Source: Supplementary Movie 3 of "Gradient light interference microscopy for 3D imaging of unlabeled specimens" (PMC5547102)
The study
The authors build gradient light interference microscopy (GLIM), an add-on to a DIC microscope that combines four phase-shifted images to measure the phase gradient in unlabelled samples, and test it on beads, cultured cells and thick, strongly scattering embryos.

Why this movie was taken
It is a long time-lapse of one embryo, held in a custom-made well to prevent focus drift. The embryos in this work are bovine, 250–300 µm thick, with imaging starting about 12 h after fertilization. No dye or fluorescent marker is used; grey levels are a GLIM signal arising from optical differences within the sample (whether phase gradient or another GLIM quantity is not stated). Single panel, 40×/0.75 NA objective; the black surround is digital cropping. The stated duration is one week, so the printed clock (00:00:00 to 06:21:22) is probably days:hours:minutes. The paper gives 30 min sampling, but the movie's frame spacing may differ. Scale bar 30 µm.

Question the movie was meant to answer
What can be seen inside a thick, unlabelled embryo with this method, and how do its structure and internal motion behave over time?

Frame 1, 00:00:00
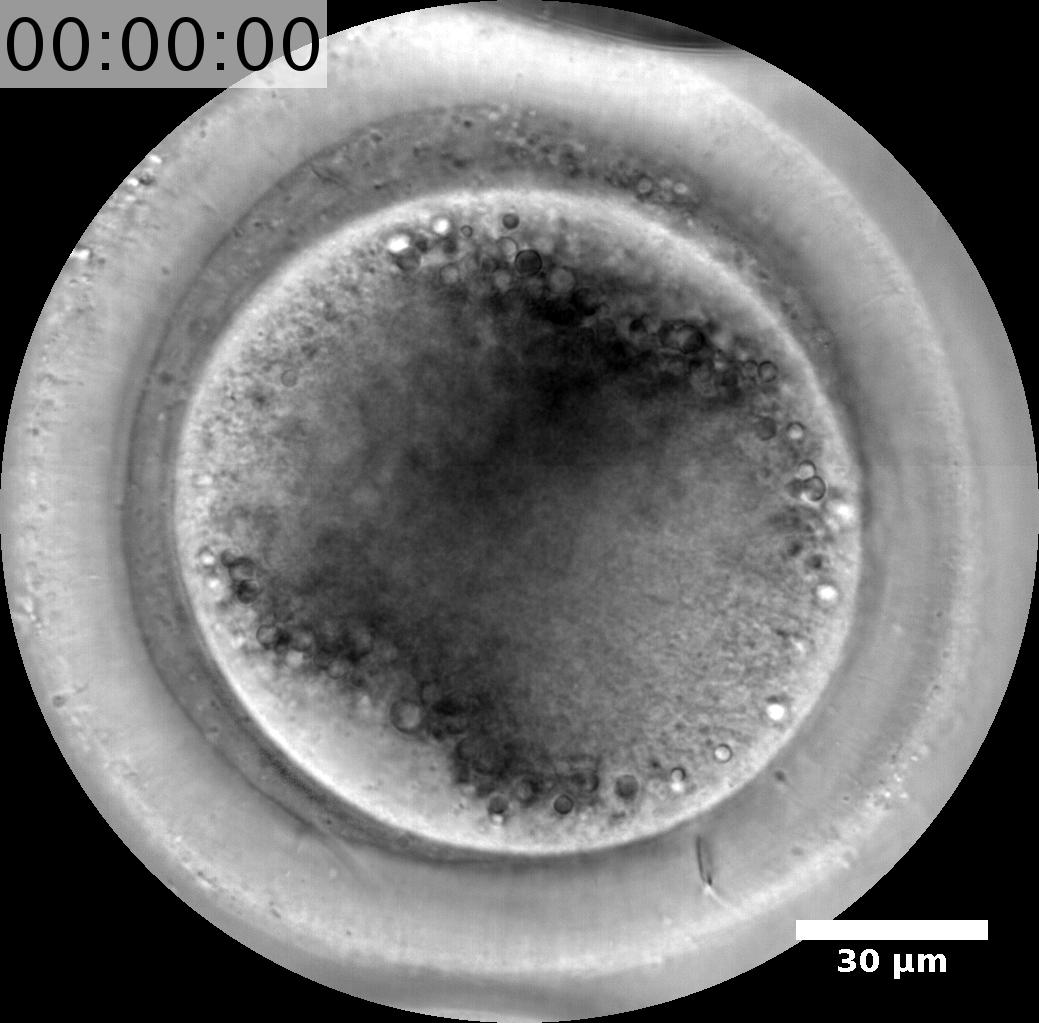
The specimen is probably a bovine zygote: a single undivided cell, the ooplasm about 105 µm across, inside its glycoprotein coat, the zona pellucida. A narrow perivitelline space holding granular debris separates the two. A slender body about 8 µm long at the zona's inner part could be a sperm head seen edge-on, but it can't be identified here.

Bovine eggs are rich in lipid, and the round, sharply refracting vesicles gathered in the outer cytoplasm are probably lipid droplets, an energy reserve burned by mitochondria. The finer grain between them would be mitochondria and other small organelles. In cattle, maternal RNA and protein drive the first divisions until the embryo's own genome takes over at about the 8–16-cell stage, with a blastocyst near day 7. A week of label-free imaging can therefore test whether this embryo cleaves, and how its organelles move, without dyes.

At the start, the cell is rounded, with a smooth, intact margin and no cleavage furrow. Its organelles are unevenly distributed: a pale cortical region nearly free of droplets borders a dense, droplet-lined mass. The dark, thick centre shows no pronuclei, which may be hidden by scattering or lie out of focus, so fertilization can't be confirmed from this frame.

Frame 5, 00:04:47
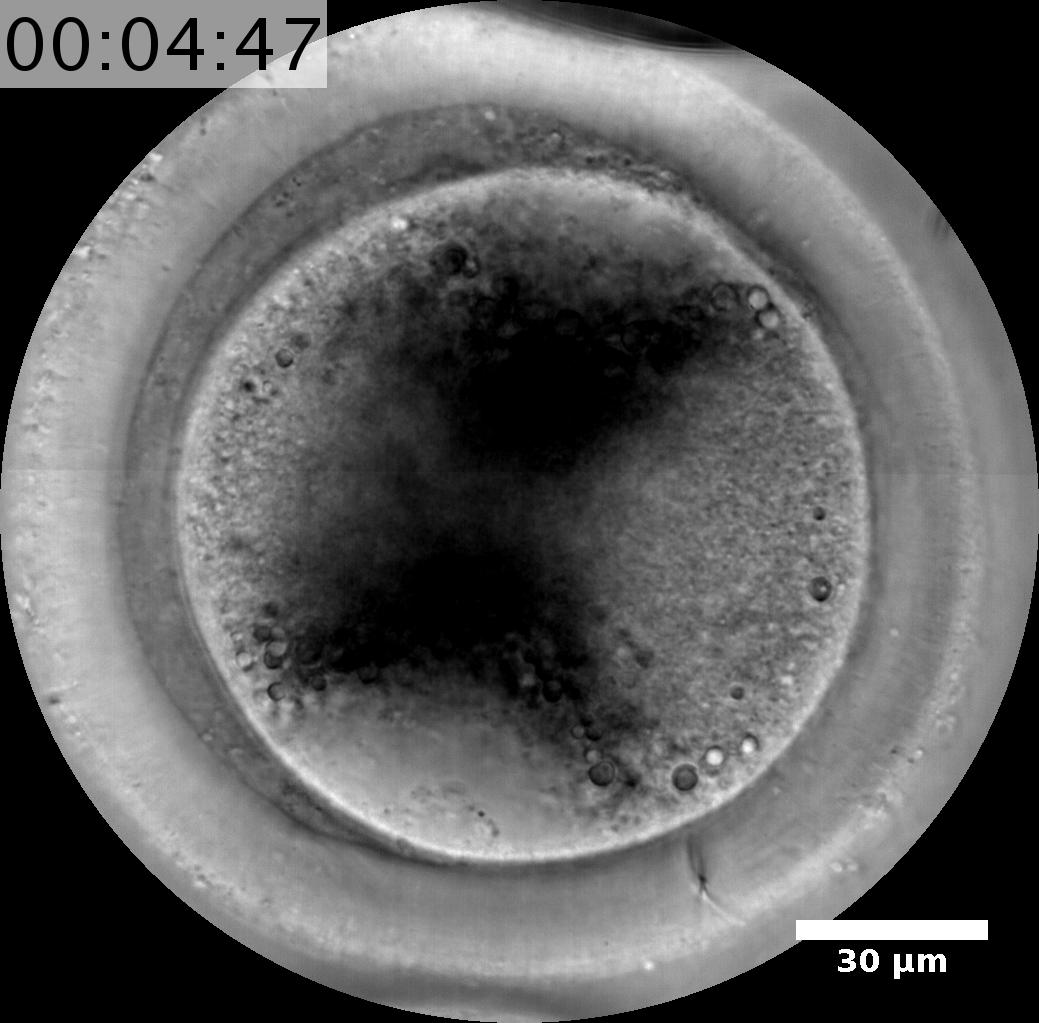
The cell is still undivided, with no furrow, while its contents separate further. The dense, droplet-rich cytoplasm withdraws from the lower cortex, and the clear region there deepens from about 15 to 30 µm, with much of the change by 01:53 and slower growth afterwards. A second, shallower clear zone opens on the opposite side, so the dense core is indented from both ends and darkens, as expected if more scattering material is packed there. Toward the right flank, rim droplets thin out, leaving finely granular cytoplasm.

In other mammalian zygotes, microtubules and actin gather mitochondria and other organelles around the pronuclei; similar transport could be acting here. But cell rotation or a shift in focal plane could also contribute. Droplets change position too much between frames to trace individually. Pronuclei remain unseen.

The slender body in the zona now shows a fine trailing filament, making a trapped sperm more plausible but not certain.

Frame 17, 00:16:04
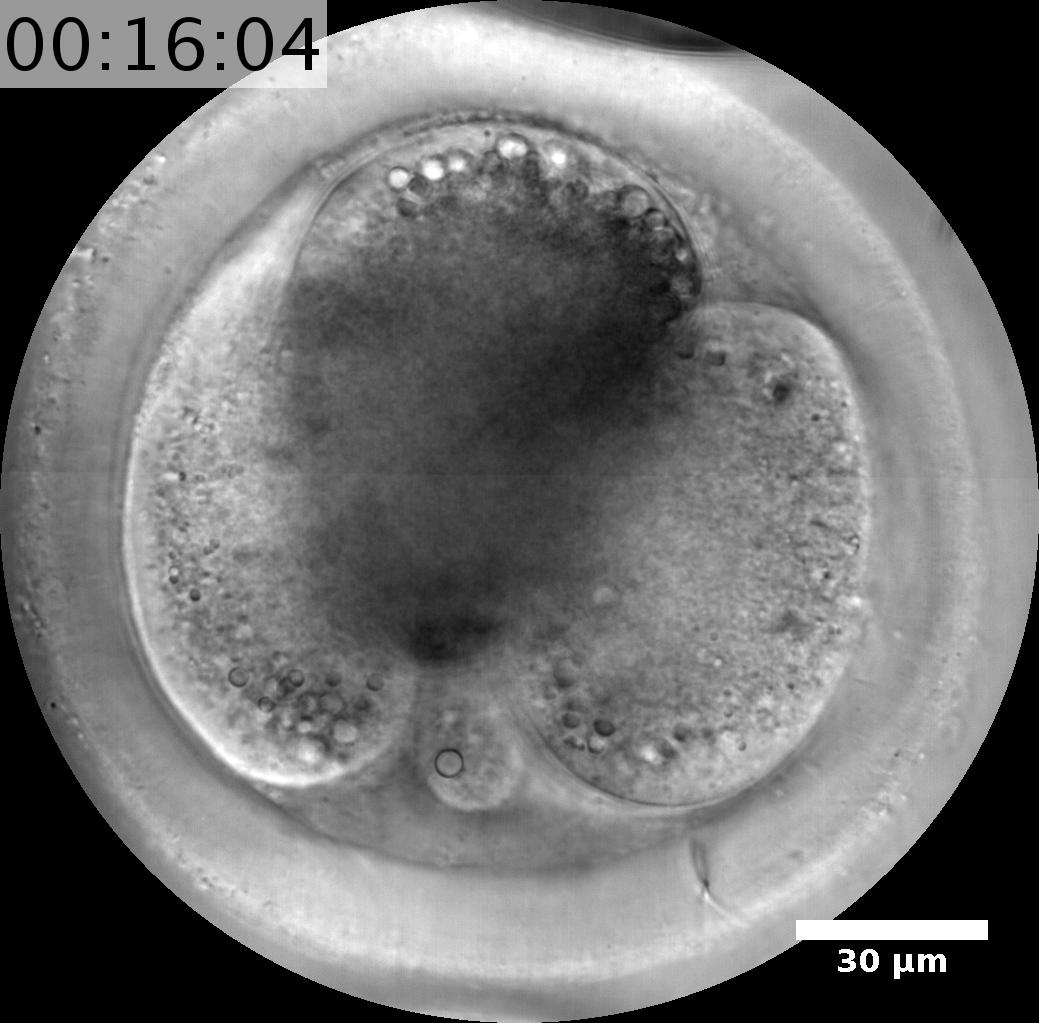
The egg cleaves abruptly and abnormally, into at least three large blastomeres at once. It is a smooth, undivided sphere at 14:27, but several furrows cut in from different sides by 15:25, and deep clefts part the cells by 16:04. Cleavage furrows are generally cut by a contracting actomyosin ring placed by the spindle, but neither is resolved here. The timing, about 27 h after fertilization, is normal for cattle, but a normal zygote makes two cells. Because all the furrows open within one hour, a full extra cell cycle could not fit between them, so direct cleavage is much likelier than two rapid divisions. In other bovine zygotes, polyspermy is the main cause of such divisions, through extra or tripolar spindles (PMC9528162). More cells may lie out of focus.

A droplet-filled lobe bulges between two furrows of the lower margin at 15:25; by 16:04 a rounded body about 16 µm wide, holding one droplet, sits in that cleft. No such body was visible beside the egg before, so it is probably a cytoplasmic fragment pinched off during cytokinesis rather than a polar body.

Beforehand, the clear cortical zones gradually refilled with droplets, from about 09:37 onward, so the earlier organelle segregation was temporary, perhaps reflecting cytoskeletal remodelling before mitosis. The daughters inherit droplets clustered near their outer margins and beside the cleft. Cleavage shows the egg was activated, without proving fertilization.

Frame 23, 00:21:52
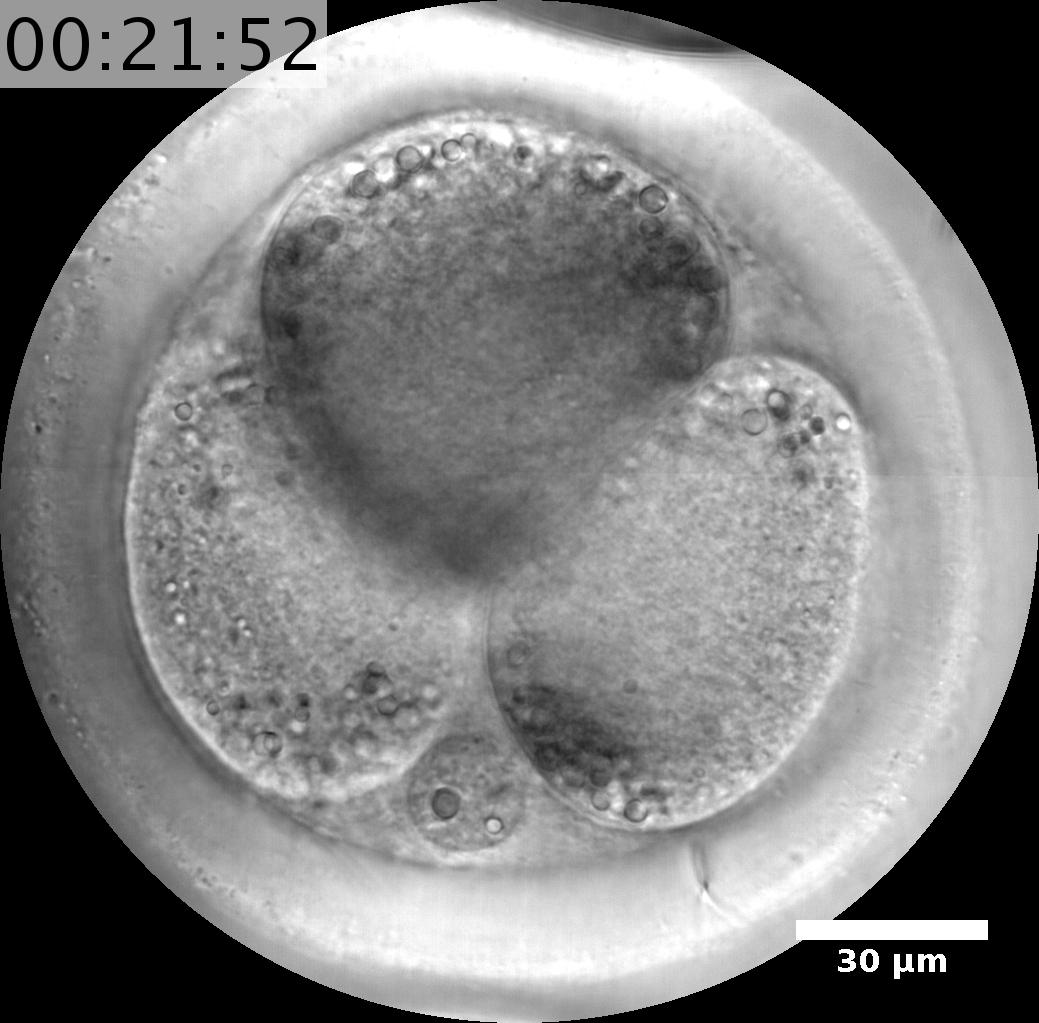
The blastomeres do not divide again; over nearly six hours they repack inside the zona, probably in interphase, although no nuclei are resolved. The top cell broadens from about 62 to 73 µm, mostly after 19:56, while its dense inner end withdraws about 13 µm from the cleft. The two lower cells bulge into the space it leaves and nearly meet. Cortical tension relaxing after cytokinesis, plus cells sliding over one another, could explain this, though a tilt or focus shift would also alter these outlines. It is too early to call it compaction, which in cattle comes at later morula stages.

The organelles stay mobile: droplets keep changing position along the outer cortex, and a dense, droplet-rich patch builds in one lower cell beside the cleft by 20:54–21:52. The small cleft body rounds up by 17:02 and now measures about 18 µm; its granular cytoplasm and droplets make a shed fragment more likely than a polar body.

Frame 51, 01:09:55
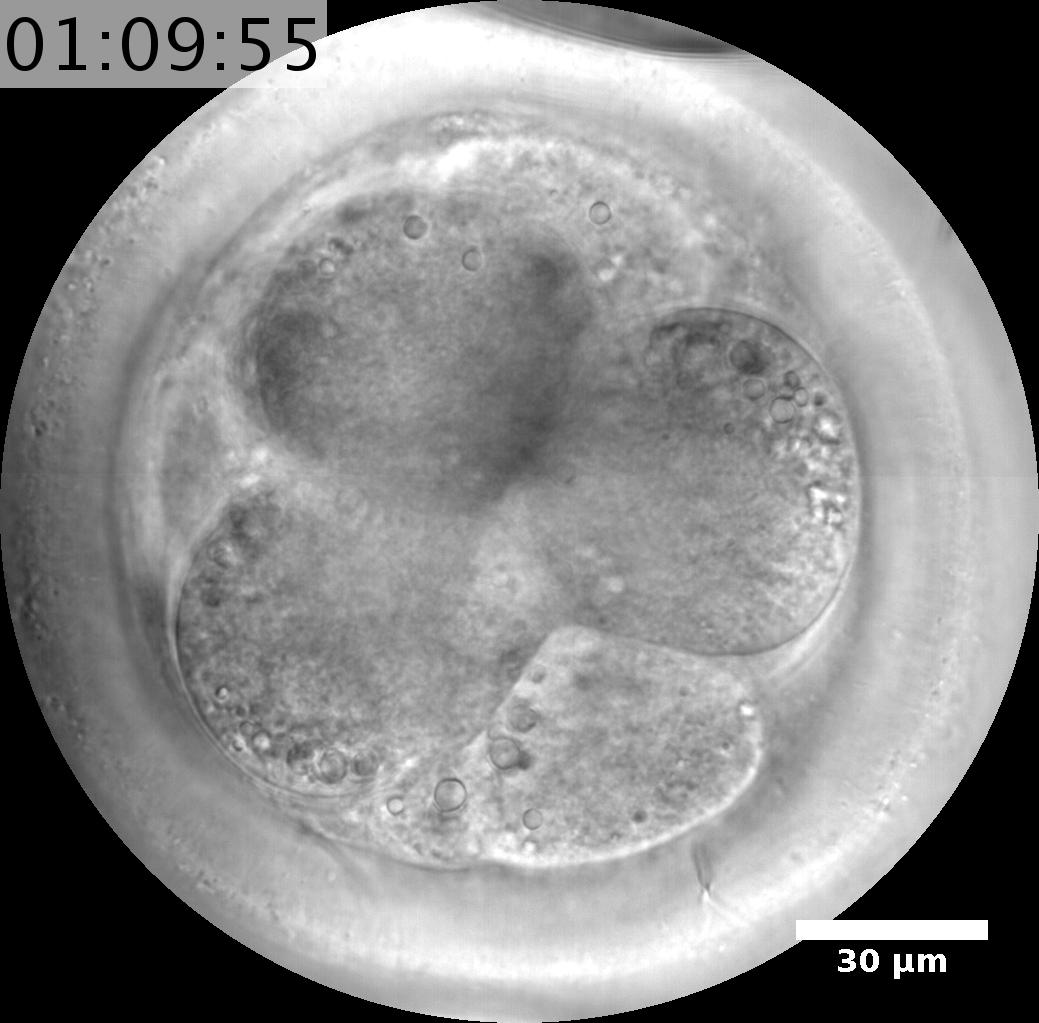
The embryo goes through a second, nearly synchronous round of cleavage. Three blastomeres are still whole at 01:05:07; a furrow cuts into the top cell by 05:24, and by 05:41 five profiles are visible, including a new one below the right cell. At least two cells therefore divided within about half an hour. A pale-rimmed profile at the left flank, clear by 08:15, may be a sixth cell partly out of focus, in which case each of the three divided once; a fragment cannot be excluded. About 14 h separate the two cleavages, long enough for a full cell cycle with DNA replication. This fits the interphase proposed earlier; spindles remain unseen. Such close timing suggests that the three cells, although born in an abnormal cleavage, kept a common cell-cycle clock.

Before dividing, the three cells pressed into flat contacts meeting at one junction, and the two lower cells shared a straight border about 25 µm long. Adhesion, perhaps through E-cadherin, and crowding inside the zona could both do this. The new cells have rounder outlines, so that flattening was temporary and not compaction. The fragment was squeezed into a wedge, showing it is soft, and can no longer be followed reliably.

After 06:14 the blastomeres settle without clear further division: the lowest cell deepens in the focal plane and droplets remain near outer margins.

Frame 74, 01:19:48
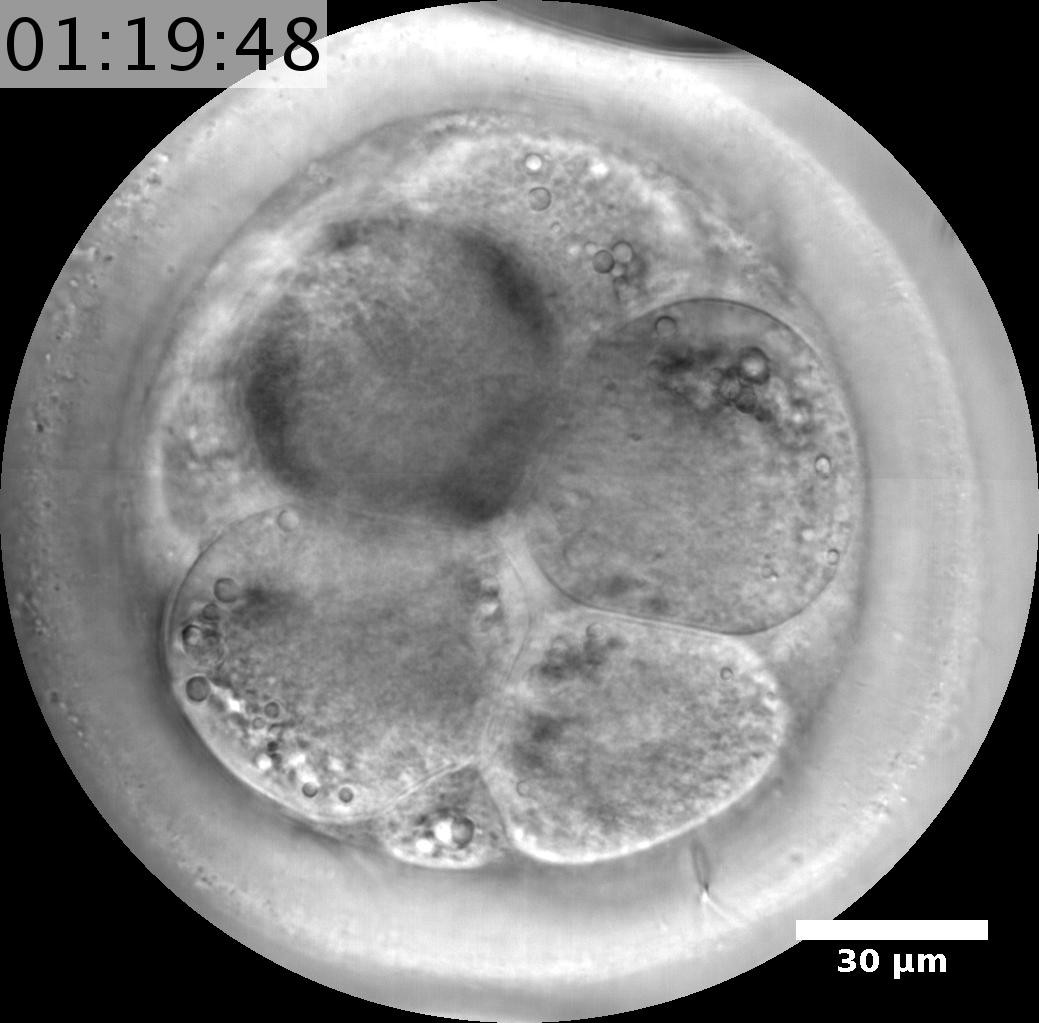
The embryo spends these ten hours between cleavages: no blastomere divides, though about 14 h have passed since the last division, as long as the previous cycle. The cells instead change how they meet. The lower-right cell loses its pointed inner end and becomes oval, the right cell's inner margin curves away, and a narrow space opens between them and the lower-left cell, clearest by 18:41. Much of this shift falls across a recording gap (13:00–16:43). Changing cortical tension or weaker adhesion could cause it, but a focus or tilt change could also reveal these borders.

Organelles keep redistributing. In the right cell, many droplets leave the outer cortex and cluster in a dense patch farther in, while the lower-left cell gains a clear upper cortical zone, resembling the zygote's temporary segregation and perhaps cytoskeletal.

The earlier fragment probably can be followed after all: a droplet-bearing body about 19 µm wide occupies the lower cleft, sharply outlined by 17:33. The pale left-flank body now shows vesicles, so it has cytoplasm, but whether it is a cell remains unclear.

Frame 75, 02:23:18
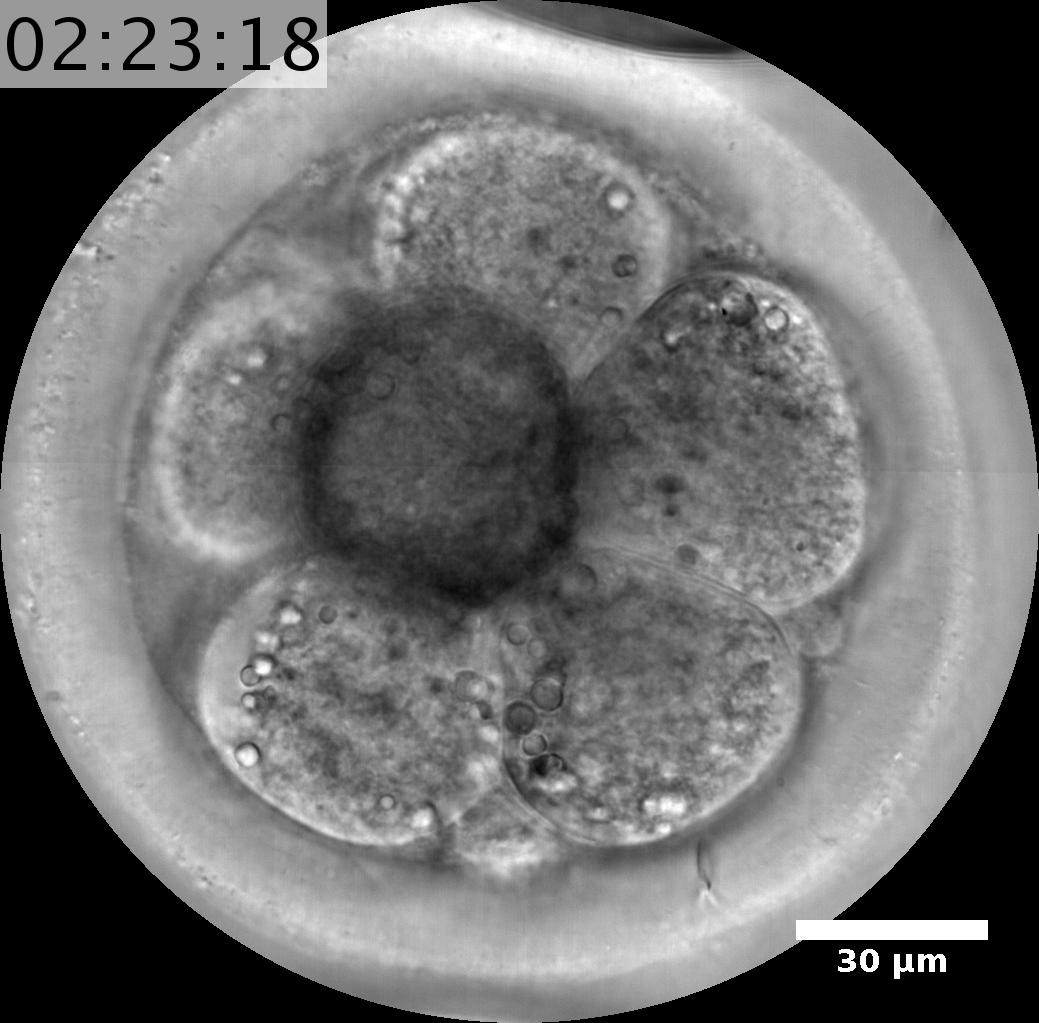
Over these 27.5 h, which were not recorded, the embryo rearranges more than it shrinks its visible cells. Five blastomere-sized profiles now ring a dark, out-of-focus sixth, and the pale left-flank body has become a rounded profile about 44 µm tall with granular cytoplasm and droplets, so it is probably a blastomere. The zona and the slender body in it have not moved, so the cells repositioned within a stationary coat.

Most outlines are roughly 42–53 µm across, without the consistent fall of about a fifth in diameter that a full extra cleavage should cause. Yet six spheres of this size would hold only about half the zygote's volume, so further cells probably lie above or below this plane and some divisions may have been missed. Two earlier cycles' worth of time has passed, so division in the visible cells probably slowed. Slowing alone is not failure: in one time-lapse study, every bovine embryo that became a blastocyst paused between cleavages (PMC10036495). Cattle embryos can also arrest around genome activation, but nothing here shows transcription.

The blastomeres stay rounded and a perivitelline gap opens beside the lower-left cell, arguing against compaction. Its droplets now stop short of the outer cortex, leaving a clear crescent about 7 µm deep, while large droplets line the lower-right cell's inner border. The cleft fragment persists. A pale, droplet-free body about 7 µm wide comes into view beside the right and lower-right cells, perhaps a polar body or another fragment.

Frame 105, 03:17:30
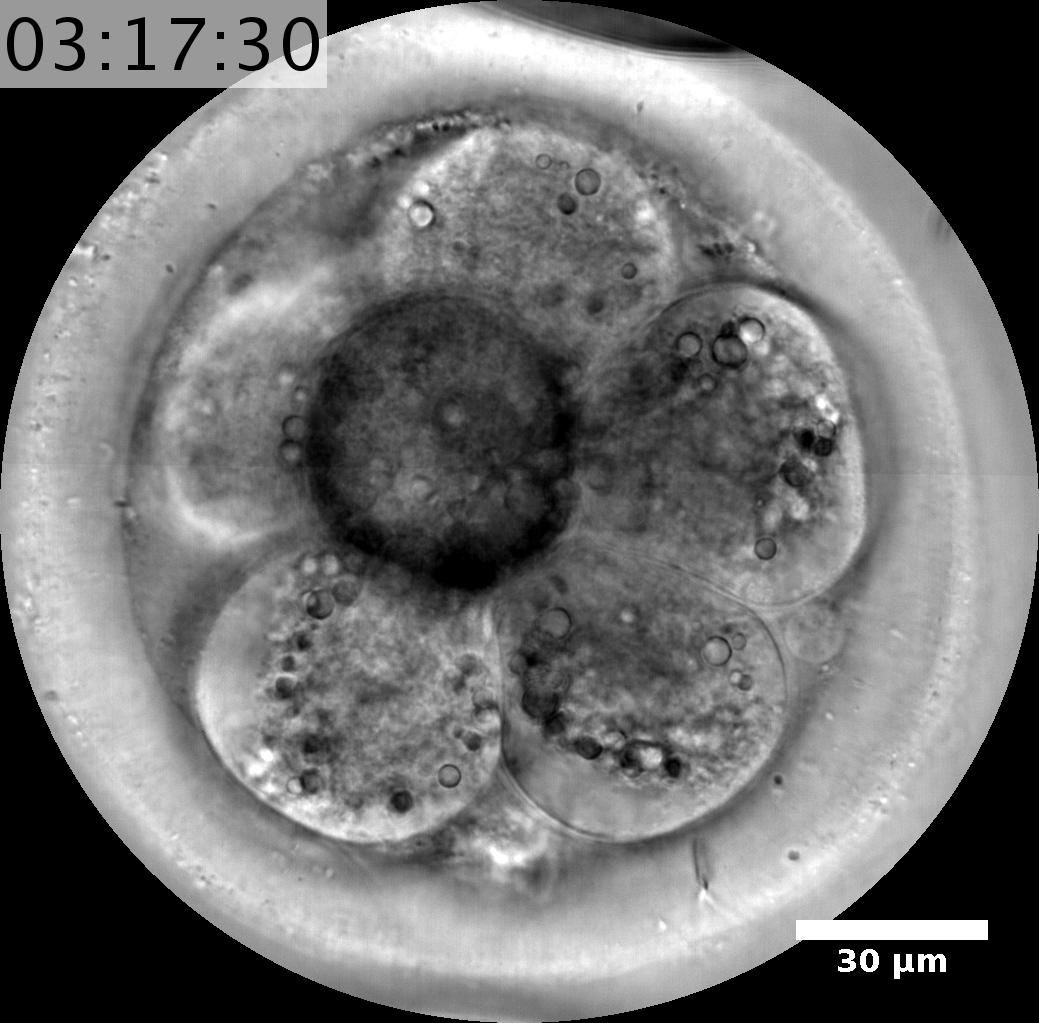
The embryo stays undivided through these 18 hours, while several blastomeres pull their organelles away from the cell cortex and their droplets grow larger. No furrow appears, and cell outlines barely change: the lower-right cell stays about 45 µm wide and the dark sixth cell 41–43 µm. This strengthens the case for a slowed cycle or arrest.

Inside, droplets and granular cytoplasm retreat gradually. The lower-left cell's clear outer crescent deepens from about 7 to 10 µm. The lower-right cell starts clearing its lower inner corner by about 03:04:46 and has a zone about 11 µm deep at the end, edged by a chain of droplets. The right cell clears its upper end between 06:35 and 11:26, then droplets move back toward it as its lower end clears. The largest droplets measured rise from about 4 to 5 µm, and rows of touching droplets form, so small ones probably fuse; focus can change which ones are seen, and lipid is not stained here.

Cortical actomyosin contraction or microtubule transport could drive the retreat. The zygote's clear zones refilled before cleavage; these may precede division or reflect failing cytoplasmic organization. Droplets still change place between successive frames, and intact cell borders argue against outright lysis, but neither establishes developmental health.

